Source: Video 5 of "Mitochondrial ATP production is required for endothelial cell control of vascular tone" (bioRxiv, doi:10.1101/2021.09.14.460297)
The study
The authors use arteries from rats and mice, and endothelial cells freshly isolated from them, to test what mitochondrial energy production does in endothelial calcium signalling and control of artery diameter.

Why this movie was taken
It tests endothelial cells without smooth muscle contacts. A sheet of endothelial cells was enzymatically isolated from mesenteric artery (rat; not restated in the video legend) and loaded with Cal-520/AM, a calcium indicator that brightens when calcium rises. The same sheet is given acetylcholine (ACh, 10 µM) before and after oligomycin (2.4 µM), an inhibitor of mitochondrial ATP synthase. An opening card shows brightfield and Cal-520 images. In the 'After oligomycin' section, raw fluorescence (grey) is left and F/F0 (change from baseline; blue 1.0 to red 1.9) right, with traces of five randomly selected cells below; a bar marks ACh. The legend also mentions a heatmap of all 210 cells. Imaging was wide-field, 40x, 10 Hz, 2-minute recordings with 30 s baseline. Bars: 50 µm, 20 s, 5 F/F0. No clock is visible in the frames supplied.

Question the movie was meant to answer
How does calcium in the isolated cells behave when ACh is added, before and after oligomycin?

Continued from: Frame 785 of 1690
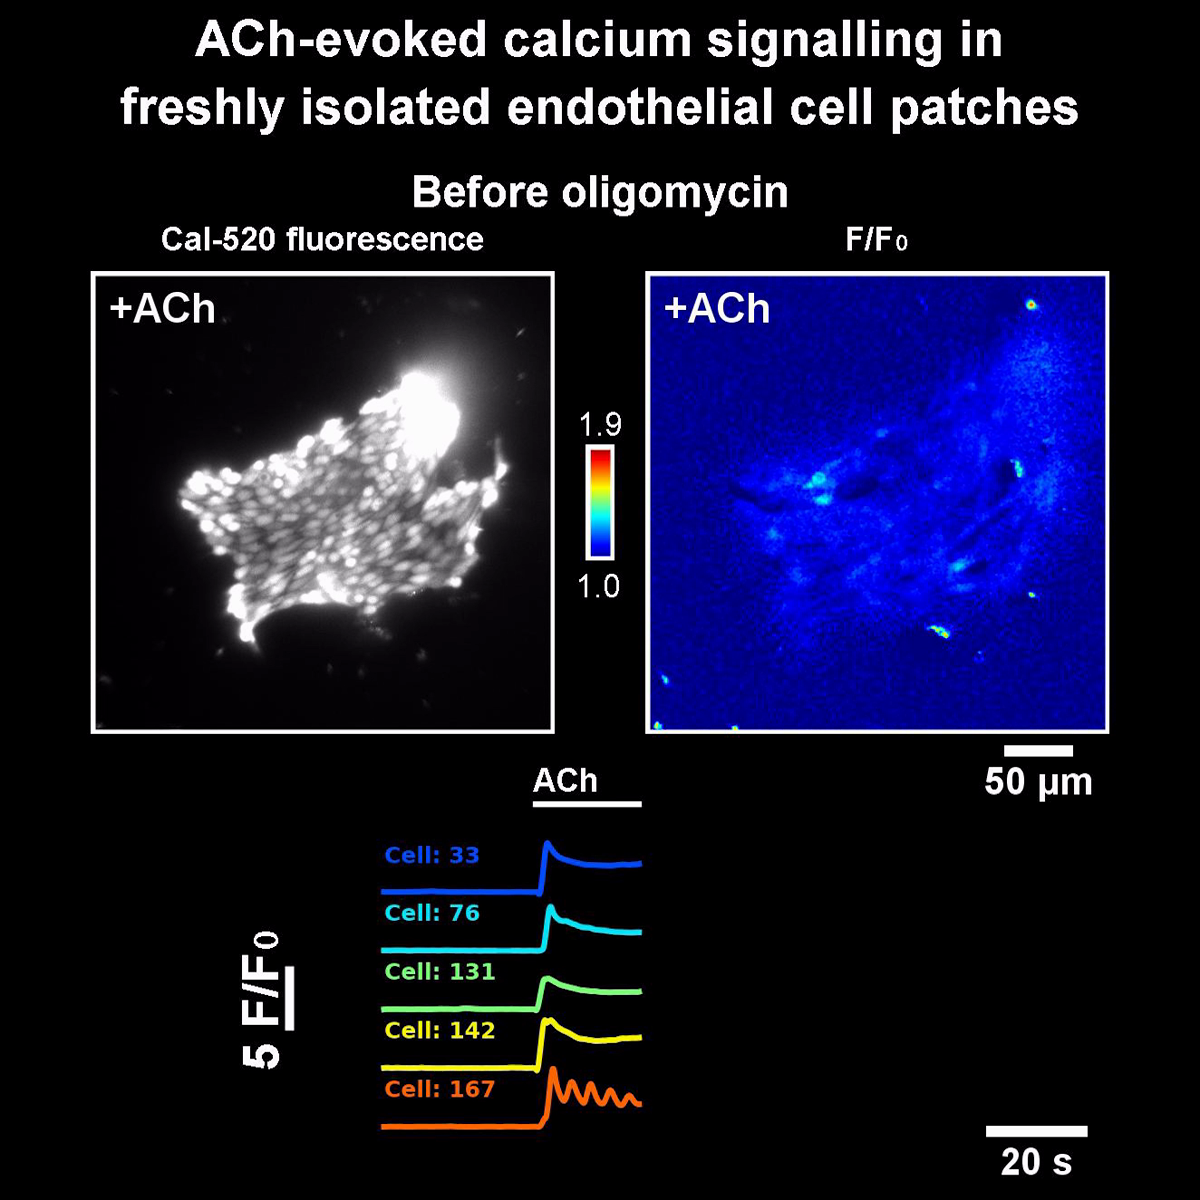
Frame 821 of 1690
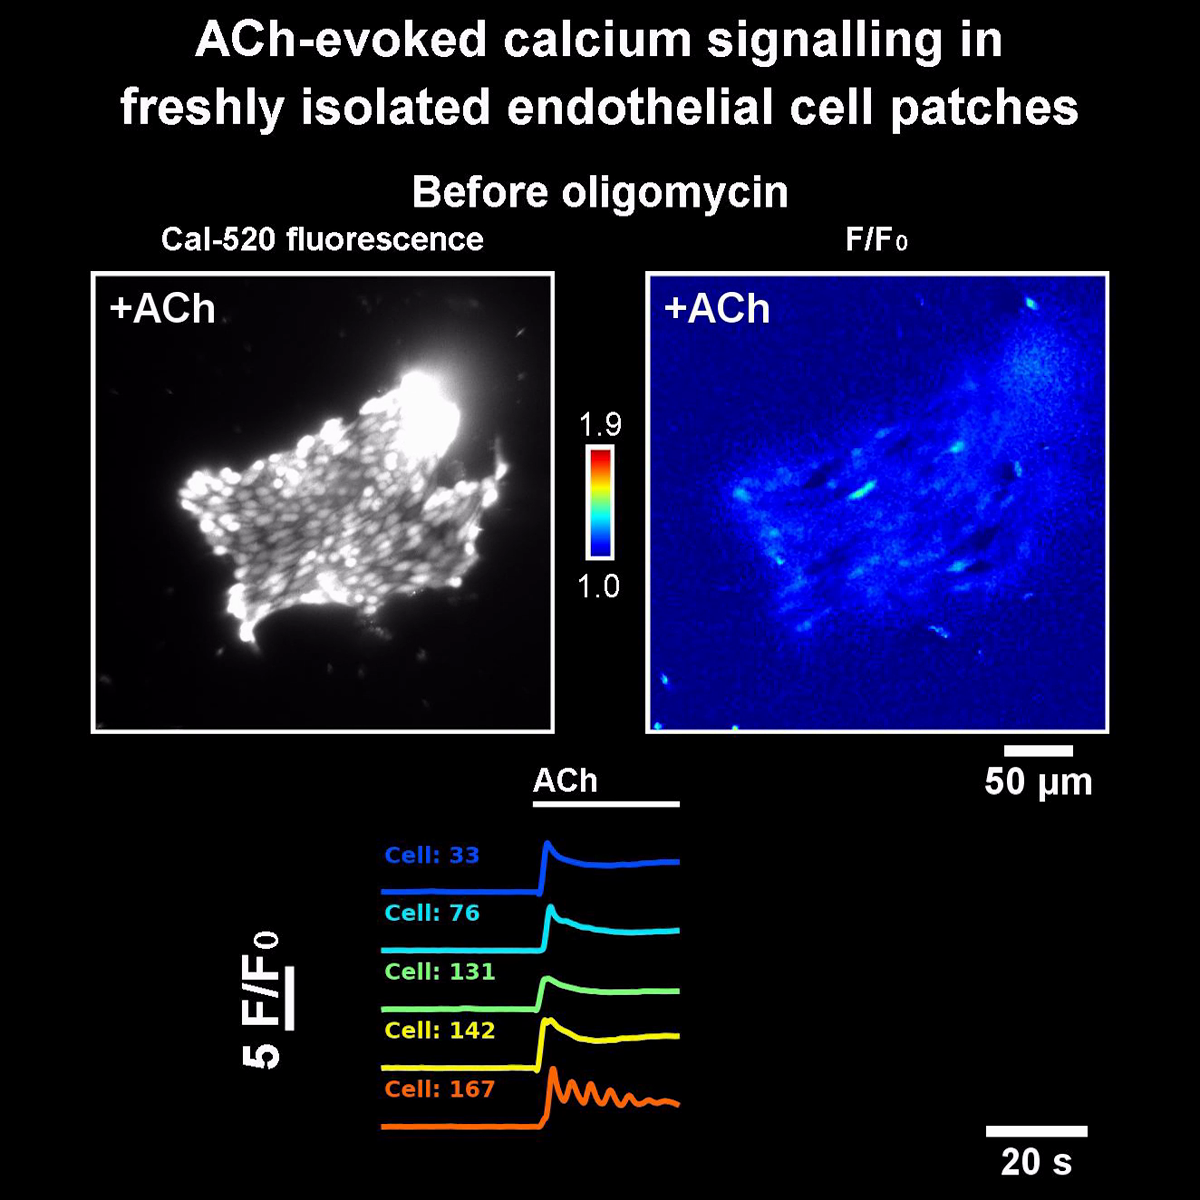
The endothelium is holding a steady raised calcium level while a few cells keep firing on top of it. Over about 7.5 s with ACh still present, cell 167's rhythm has almost died away: its later peaks still come near every 4 s but are now ripples on a level well above baseline. Continued entry and ATP-driven clearance have probably come close to balance there, with too little feedback left to drive full release cycles.

That damping is not general. A cell near the tip and one toward the opposite margin, about 130 µm away, each give a strong flare, less than a second apart, at the 5 s interval they have kept since early in the response. An interior cell fires twice about 5 s apart. The tip and lower-corner cells also flare, without recruiting the sheet. The cells lying between these oscillators stay steady, which argues against a travelling wave; similar periods started together by ACh could keep them in step, though coupling is not excluded.

Cell 76 has stopped falling, 33 and 142 edge upward, and 131 is flat, so sustained signalling outlasts the initial surge. This is the reference against which oligomycin will be judged.

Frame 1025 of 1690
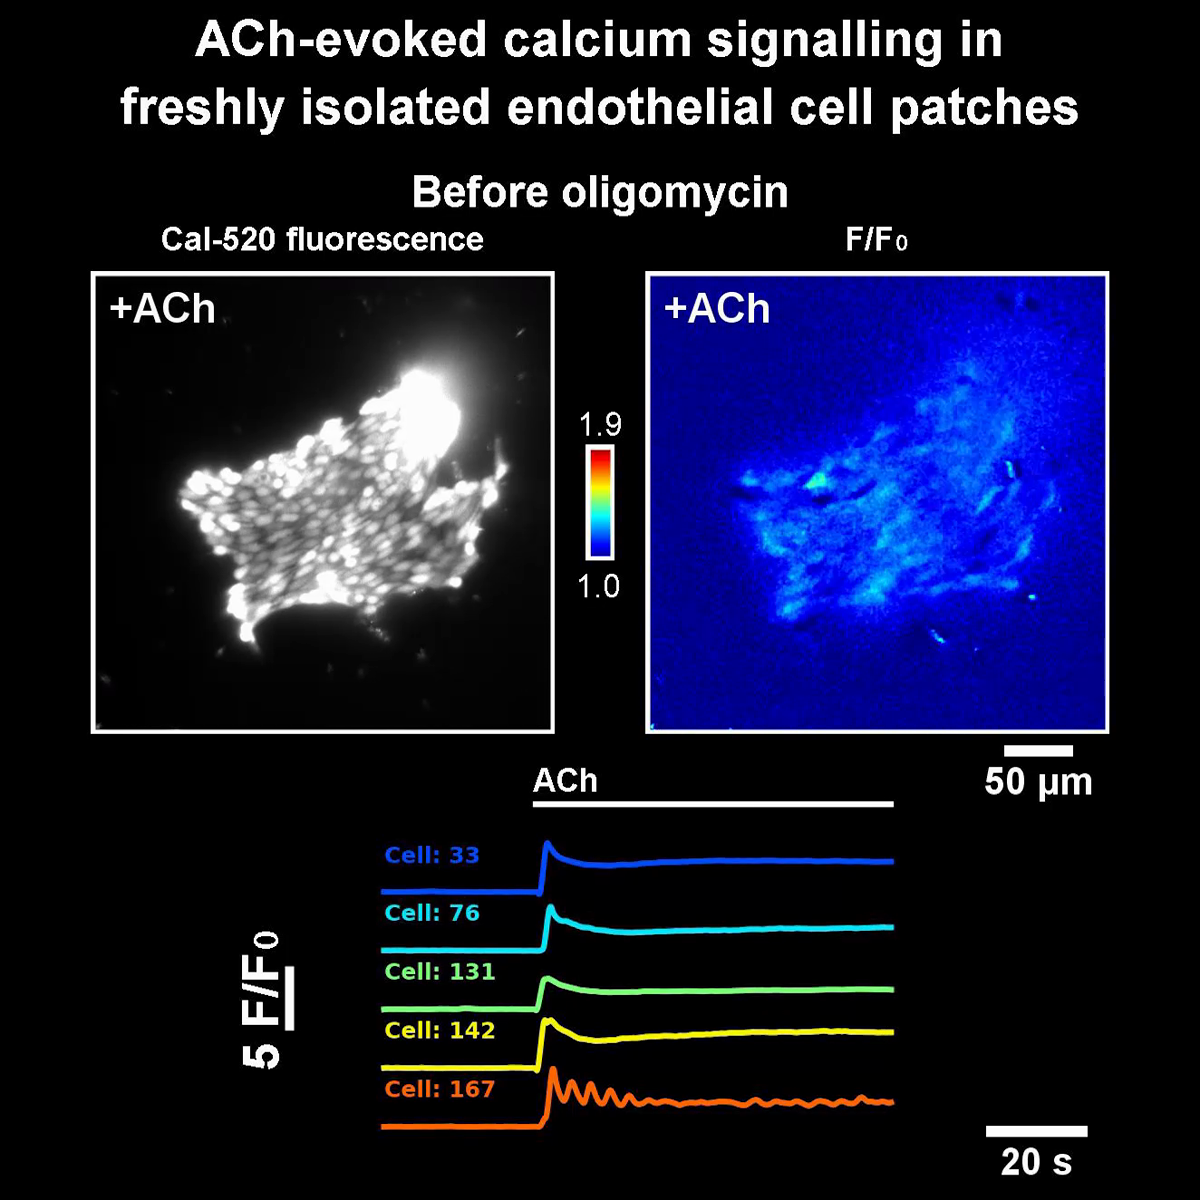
The endothelium sustains its ACh response for over a minute, which finite stores alone are unlikely to support; calcium entry probably balances ATP-driven export and refills the endoplasmic reticulum. Over about 42 s, cells 33 and 131 stay nearly flat, while 76 and 142 drift upward before 142 levels off. None heads back to baseline, so receptor signalling has not run down.

Cell 167 had not fallen silent, as I expected: after a lull of faint ripples, small peaks return about every 4 s from some 44 to 65 s after ACh. Its clock therefore ran at nearly its early pace; only the calcium moved per cycle had shrunk. Elsewhere, the cell near the tip and the one toward the opposite margin fire every 5.5 s or so throughout, almost undiminished and within about a second of each other, without a spreading wave. Several other cells whose early rhythm had damped begin cycling again, so the plateau can still support release and refilling.

The diffuse F/F0 signal strengthens modestly, then holds, as does raw Cal-520, at about two and a half times rest. Paired bright and dark edges suggest slight sheet movement, which may contribute.

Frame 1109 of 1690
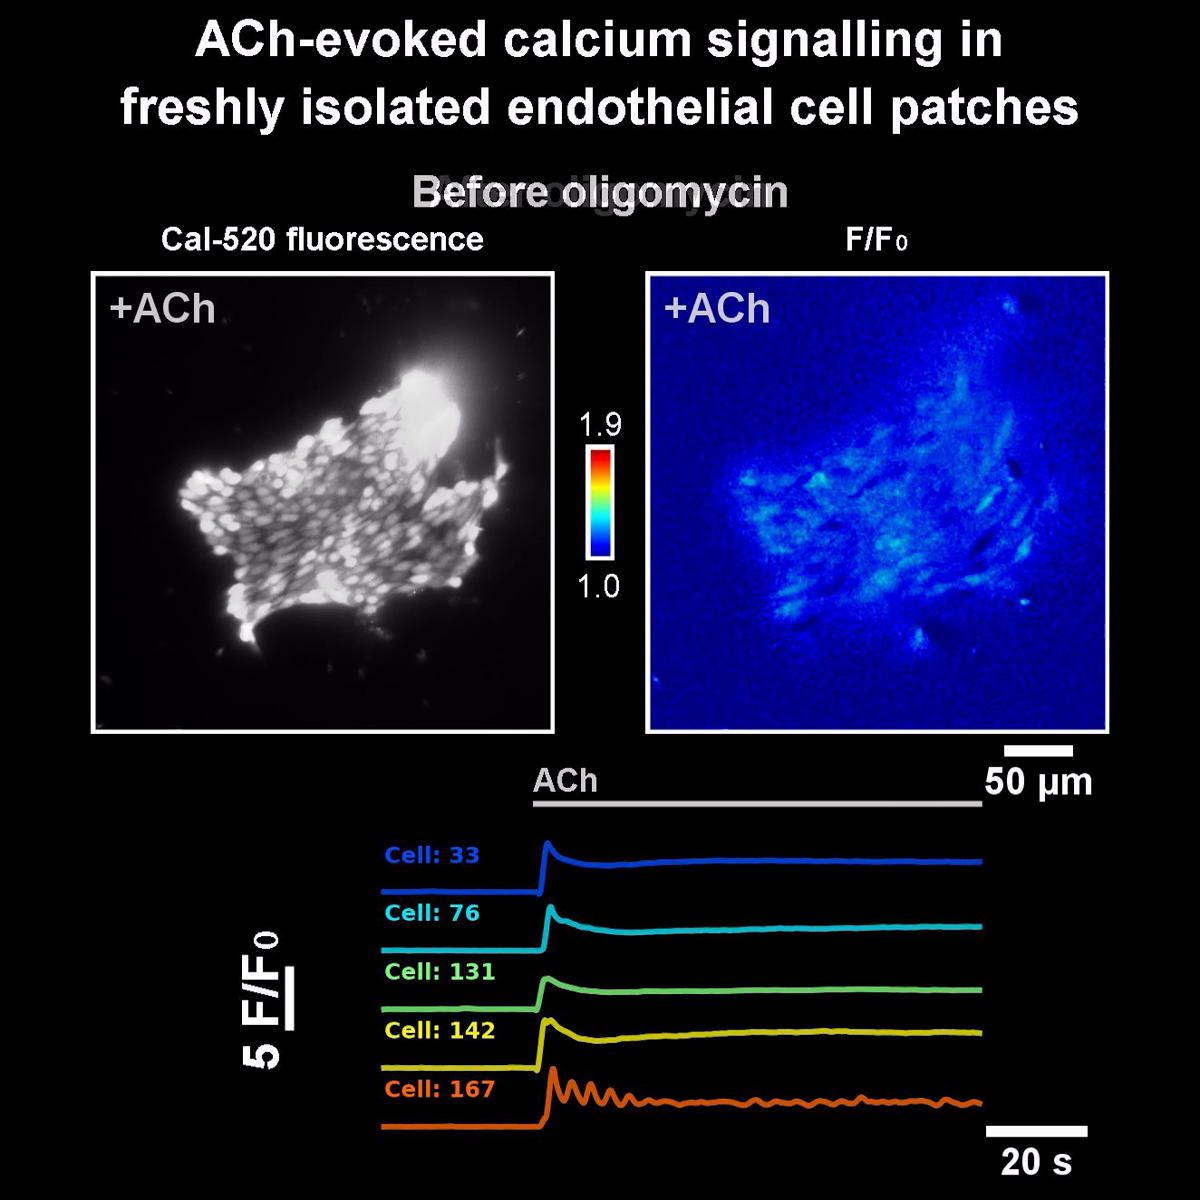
The endothelium sustains its calcium response nearly to the end of the pre-oligomycin recording, close to 90 s after ACh arrived. Over the last 17 s or so, cells 33 and 131 stay flat, 76 edges up and 142 slips slightly, all well above baseline. Entry and store release probably still match ATP-driven clearance, with no sign that energy supply or receptor signalling is failing.

Cell 167 shows small ripples and one more distinct peak, about 16 s after its last clear one, so its firing is now sparser and less regular than its 4 s rhythm. The cell near the tip keeps its beat, flaring about every 5.5 s to the end, and the one toward the opposite margin fires with it. Other cells whose rhythm had damped early are cycling again. None recruits the sheet, so local release cycles continue on the shared plateau.

The final softening of F/F0 coincides with the cross-fade to the next recording, so it is not calcium recovery and says nothing yet about oligomycin.

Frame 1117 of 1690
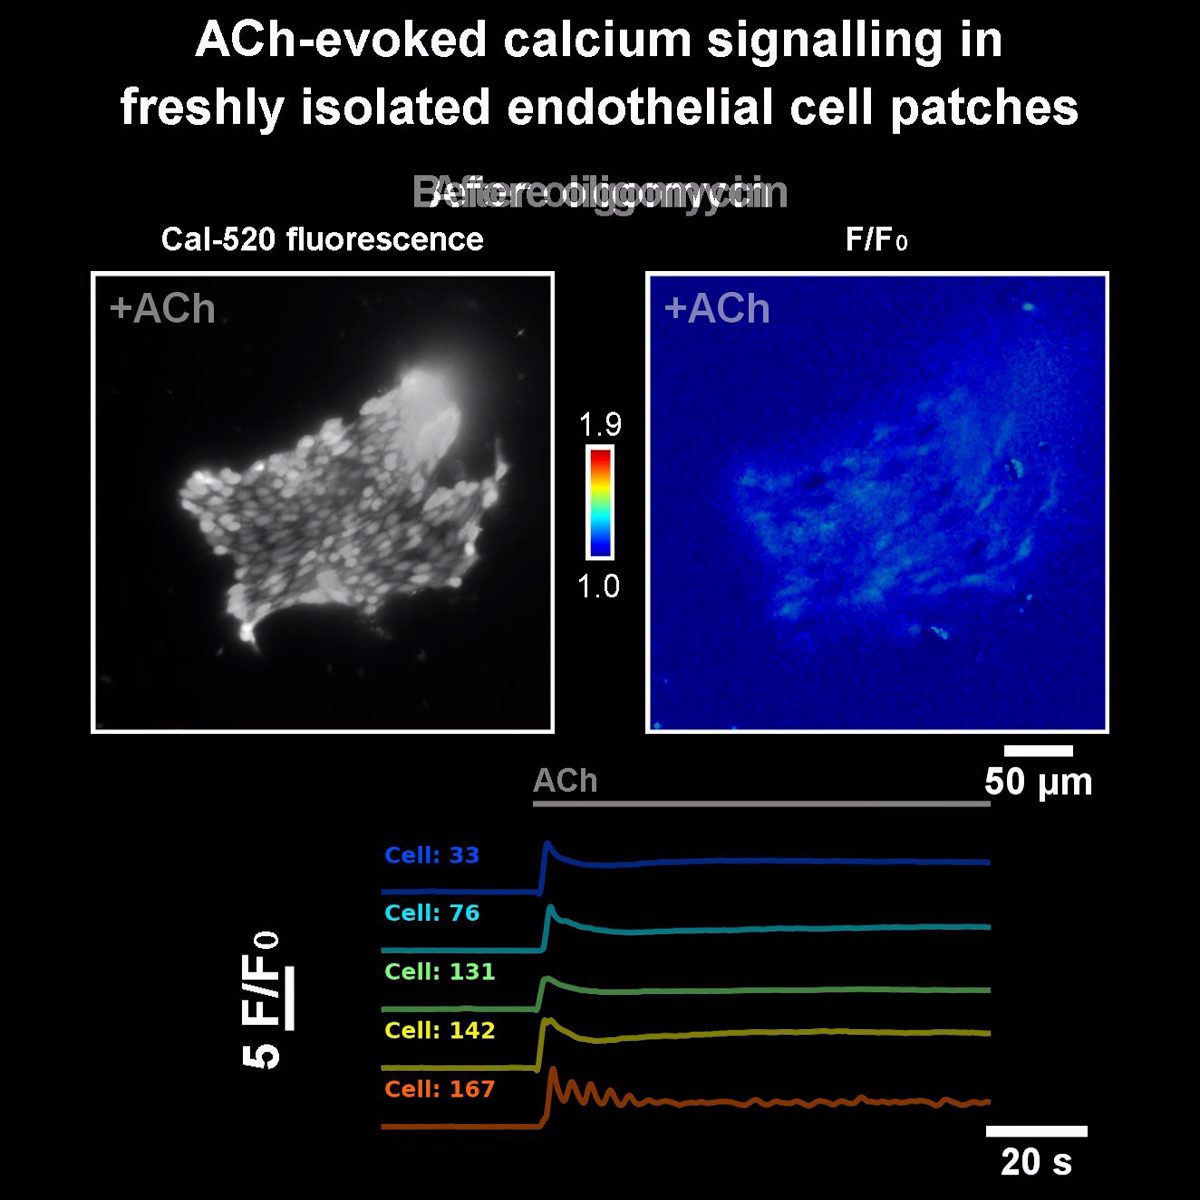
The endothelium is still in its pre-oligomycin plateau, and the traces run on for about 2 s beyond the previous view. All five traced cells stay well above baseline, with only small ripples in cell 167, so calcium entry and ATP-driven clearance probably remain close to balance.

One interior cell, distinct from the near-tip cell that was brighter just before, rises in F/F0 and then fades more than the cells around it within 1-2 s. This is the next turn of that cell's own cycle, about 5 s after its last, and it does not recruit the sheet. The F/F0 pattern also jumps at off-sheet fragments and the clump, as it has repeatedly through the recording, which points to small movements or focus shifts rather than a coordinated calcium event.

The overall dimming is the fade, not recovery after ACh. The 'After oligomycin' title is appearing, but no response under the inhibitor can be read yet.

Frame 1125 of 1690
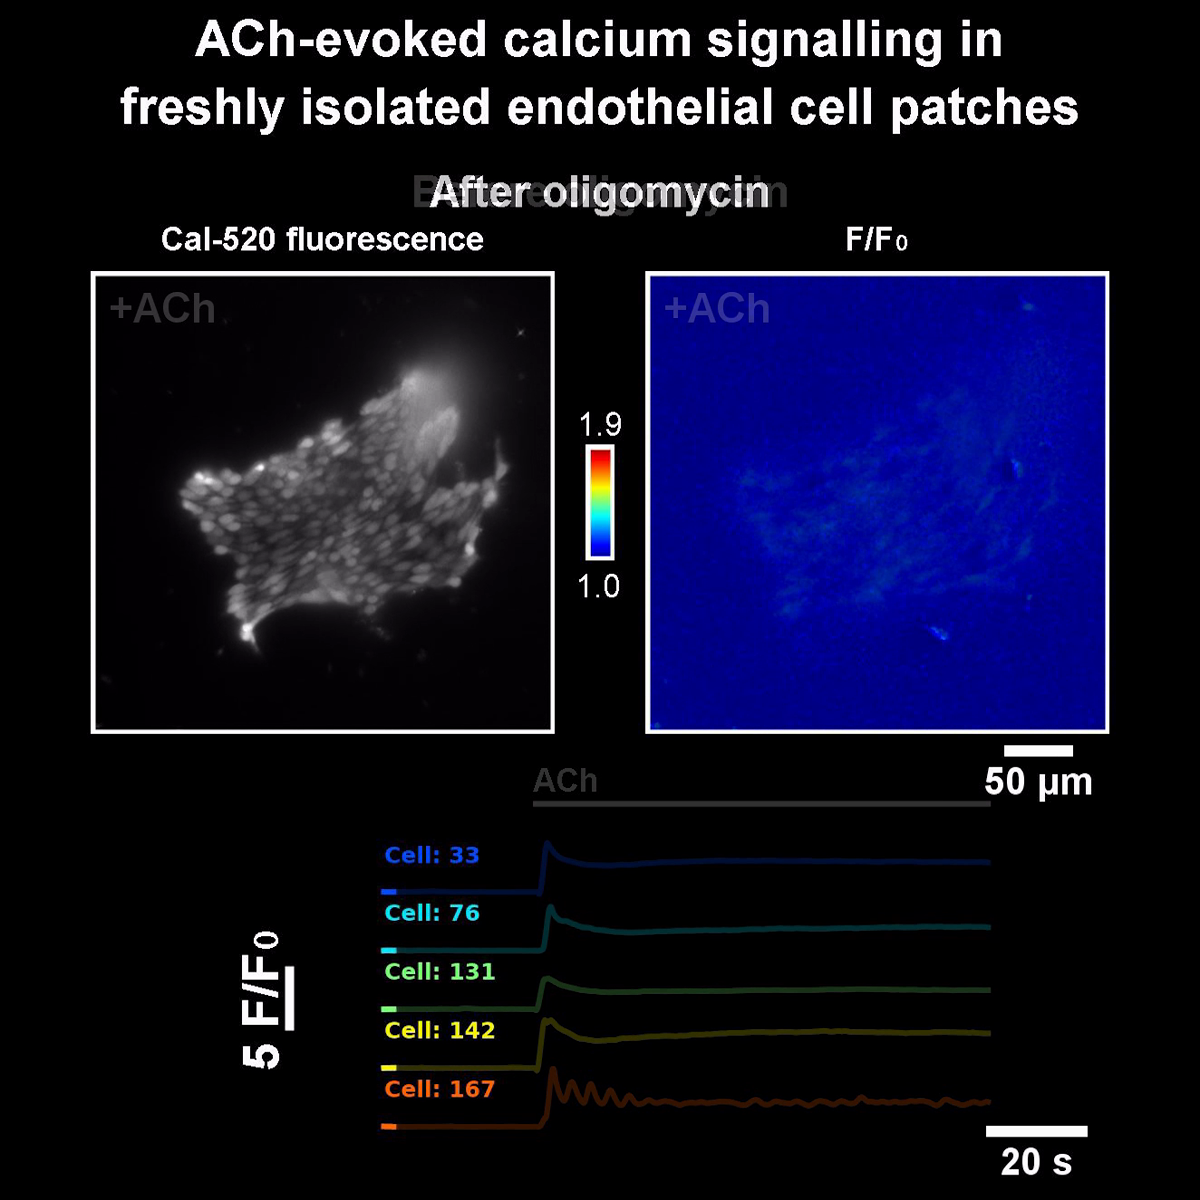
The endothelium is now at rest in a new recording, with oligomycin on board and no ACh yet. All five traced cells run flat for their first 2-3 s, while the fading plateau, ACh bar and F/F0 glow belong to the earlier recording. Their disappearance is therefore not calcium recovering.

Blocking ATP synthase has not visibly set off spontaneous firing so far. Raw Cal-520 looks dimmer than during the plateau, and the clumped end has less glare. That fits calcium having fallen after the first ACh exposure, and argues against gross overload, so glycolytic ATP may be supporting the pumps. Dye loss, bleaching or refocusing could also dim the cells, and F/F0 uses a fresh reference, this time close to the resting level, so resting calcium may still have shifted. Whether ACh can still trigger release remains untested here.

